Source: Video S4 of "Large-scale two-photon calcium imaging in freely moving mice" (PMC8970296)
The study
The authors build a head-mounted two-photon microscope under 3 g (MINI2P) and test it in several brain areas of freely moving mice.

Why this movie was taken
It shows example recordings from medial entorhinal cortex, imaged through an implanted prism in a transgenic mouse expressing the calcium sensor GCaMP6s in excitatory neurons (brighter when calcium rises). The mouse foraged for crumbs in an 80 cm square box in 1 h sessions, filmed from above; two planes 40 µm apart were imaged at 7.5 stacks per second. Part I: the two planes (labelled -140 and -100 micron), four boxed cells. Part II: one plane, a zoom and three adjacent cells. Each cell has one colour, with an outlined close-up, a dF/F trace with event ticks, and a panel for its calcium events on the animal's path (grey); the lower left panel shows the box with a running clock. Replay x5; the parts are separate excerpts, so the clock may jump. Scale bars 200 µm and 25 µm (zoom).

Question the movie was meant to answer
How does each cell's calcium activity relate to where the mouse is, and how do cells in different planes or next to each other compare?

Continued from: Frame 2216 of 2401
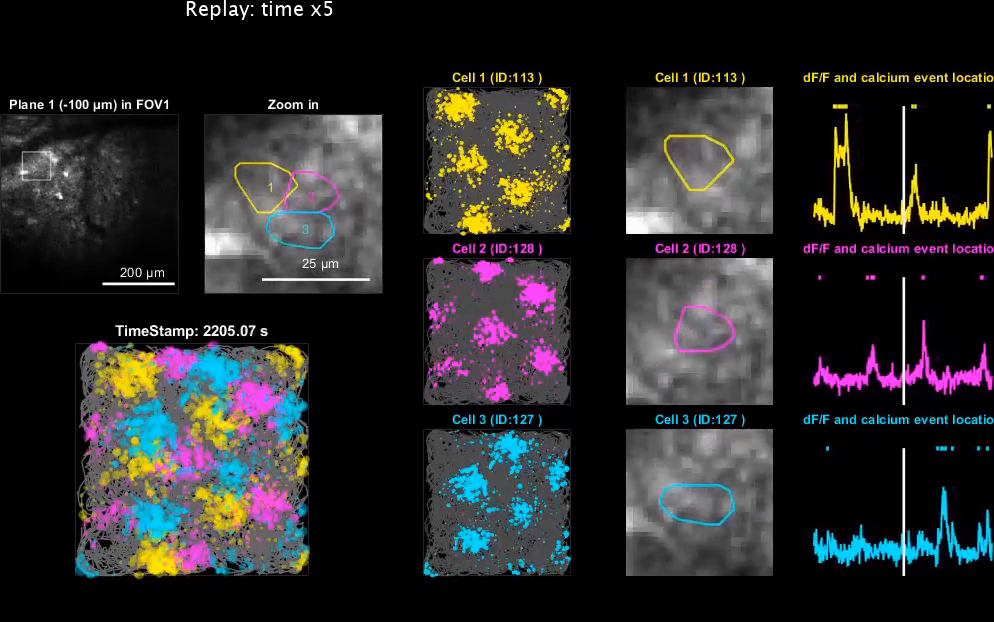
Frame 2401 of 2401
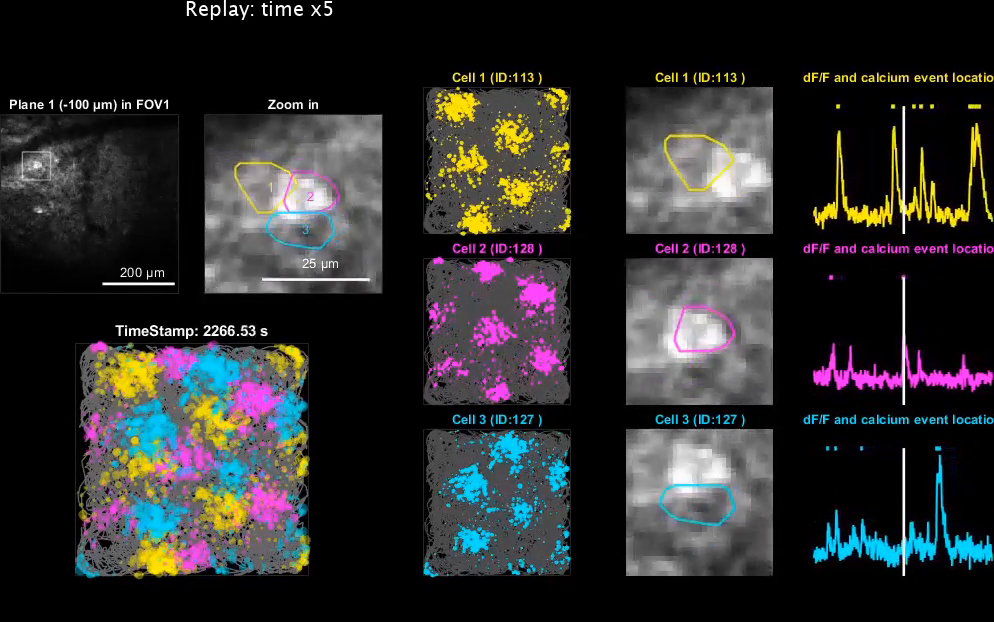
The three neighbours keep taking turns, but in no fixed order. Cell 1 peaks near 2210 s, cell 2 about 4 s later and cell 3 near 2221 s; around 2238 s cell 2 leads cell 1 by 2–3 s; then cell 1, near 2263 s, leads cell 2 again. A one-way chain of connections would not reverse like this, so the order probably depends on which offset fields the mouse crosses and in which direction.

Cell 2's soma now fills its outline at 2266.53 s with its own transient. Its brightness spills past the outline into the overlap with cell 1, yet the traces of cells 1 and 3 stay near baseline, the most direct sign so far that leakage is small.

The lattices have not moved by the end of the excerpt, about 38 minutes in. For these three cells, adjacent neurons share grid spacing but differ in phase, so even one small patch of cortex represents several parts of the floor; three cells cannot show how general that is.

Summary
Excitatory neurons of the medial entorhinal cortex, which the authors label grid cells, fire in bursts at certain places as the mouse forages, and GCaMP6s reports each burst as a smoothed, slightly delayed transient. In the first excerpt, four cells in two planes had scattered event clusters by 81.60 s. Repeated passes built compact fields by 732.13 s, and at 1385.20 s these formed rough triangles about 30 cm per side, offset between cells. The fields had not moved when the excerpt ended at 1466.67 s.

The second excerpt replays the same session: the mouse's path and the -100 µm plane match the first at equal clock times, so all seven cells were recorded together. Three touching neurons showed fields by 398.80 s, and cell 2's hexagon was complete by 1932.13 s. Some fields at walls and corners filled in slowly, about one spacing from existing ones. The neighbours often fired one after another, with some overlap and in no fixed order, through 2266.53 s. In other work, recurrent networks driven by self-motion are thought to generate such lattices and hold their offsets [PMC10874432], with landmarks correcting drift; the movie shows only the resulting firing.

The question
For these seven cells, the movie answers clearly how activity relates to place: events pile up in repeated, regularly spaced fields, as in grid cells (frames 941 and 2401), although no grid score is shown and part I's cell 3 is sparser. It answers the comparison partly. Cells 40 µm apart in depth have similar spacing but offset fields (frames 666 and 941), and so do touching neighbours (frames 1711 to 2401). Yet part II's cell 1 and part I's cell 4, in one plane but more than three times farther apart than the touching cells, share nearly the same fields. So touching does not mean sharing phase, and distance does not prevent it. Leakage cannot easily explain the neighbours' separate maps: in frame 2401 cell 2's soma is bright while cells 1 and 3 stay near baseline. Seven chosen cells cannot show how phase depends on distance or depth across the population.

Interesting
1. Two separated cells share fields within about 4 cm, while touching cells differ and together cover much of the floor. Other studies report clusters that each hold the full range of phases [PMC11530233]; a phase repeating across tissue would fit. I am fairly sure of the match, but not of its meaning, since the authors chose these cells. Test: compare phase difference with anatomical distance for all simultaneously recorded pairs, against shuffled positions.

2. Cell 2's left and lower-left fields stayed weaker than its other fields at 830.80 s and were still sparse at the end. Unequal peak rates, which in other recordings recur across sessions [PMC5558037], could help distinguish places within a repeating lattice. I am moderately sure of the difference in event density, but not its cause. Test: divide events by time spent in each place, and check whether the ranking repeats across sessions.

3. Fields showed no obvious drift over about 38 minutes. Walls or other landmarks probably correct accumulated self-motion error; in other work, mouse grid firing was disrupted in darkness [PMC5026695]. I am fairly sure of the stability, though cumulative maps could hide small shifts. Test: compare maps from separate time blocks, then rotate cues or record in darkness.

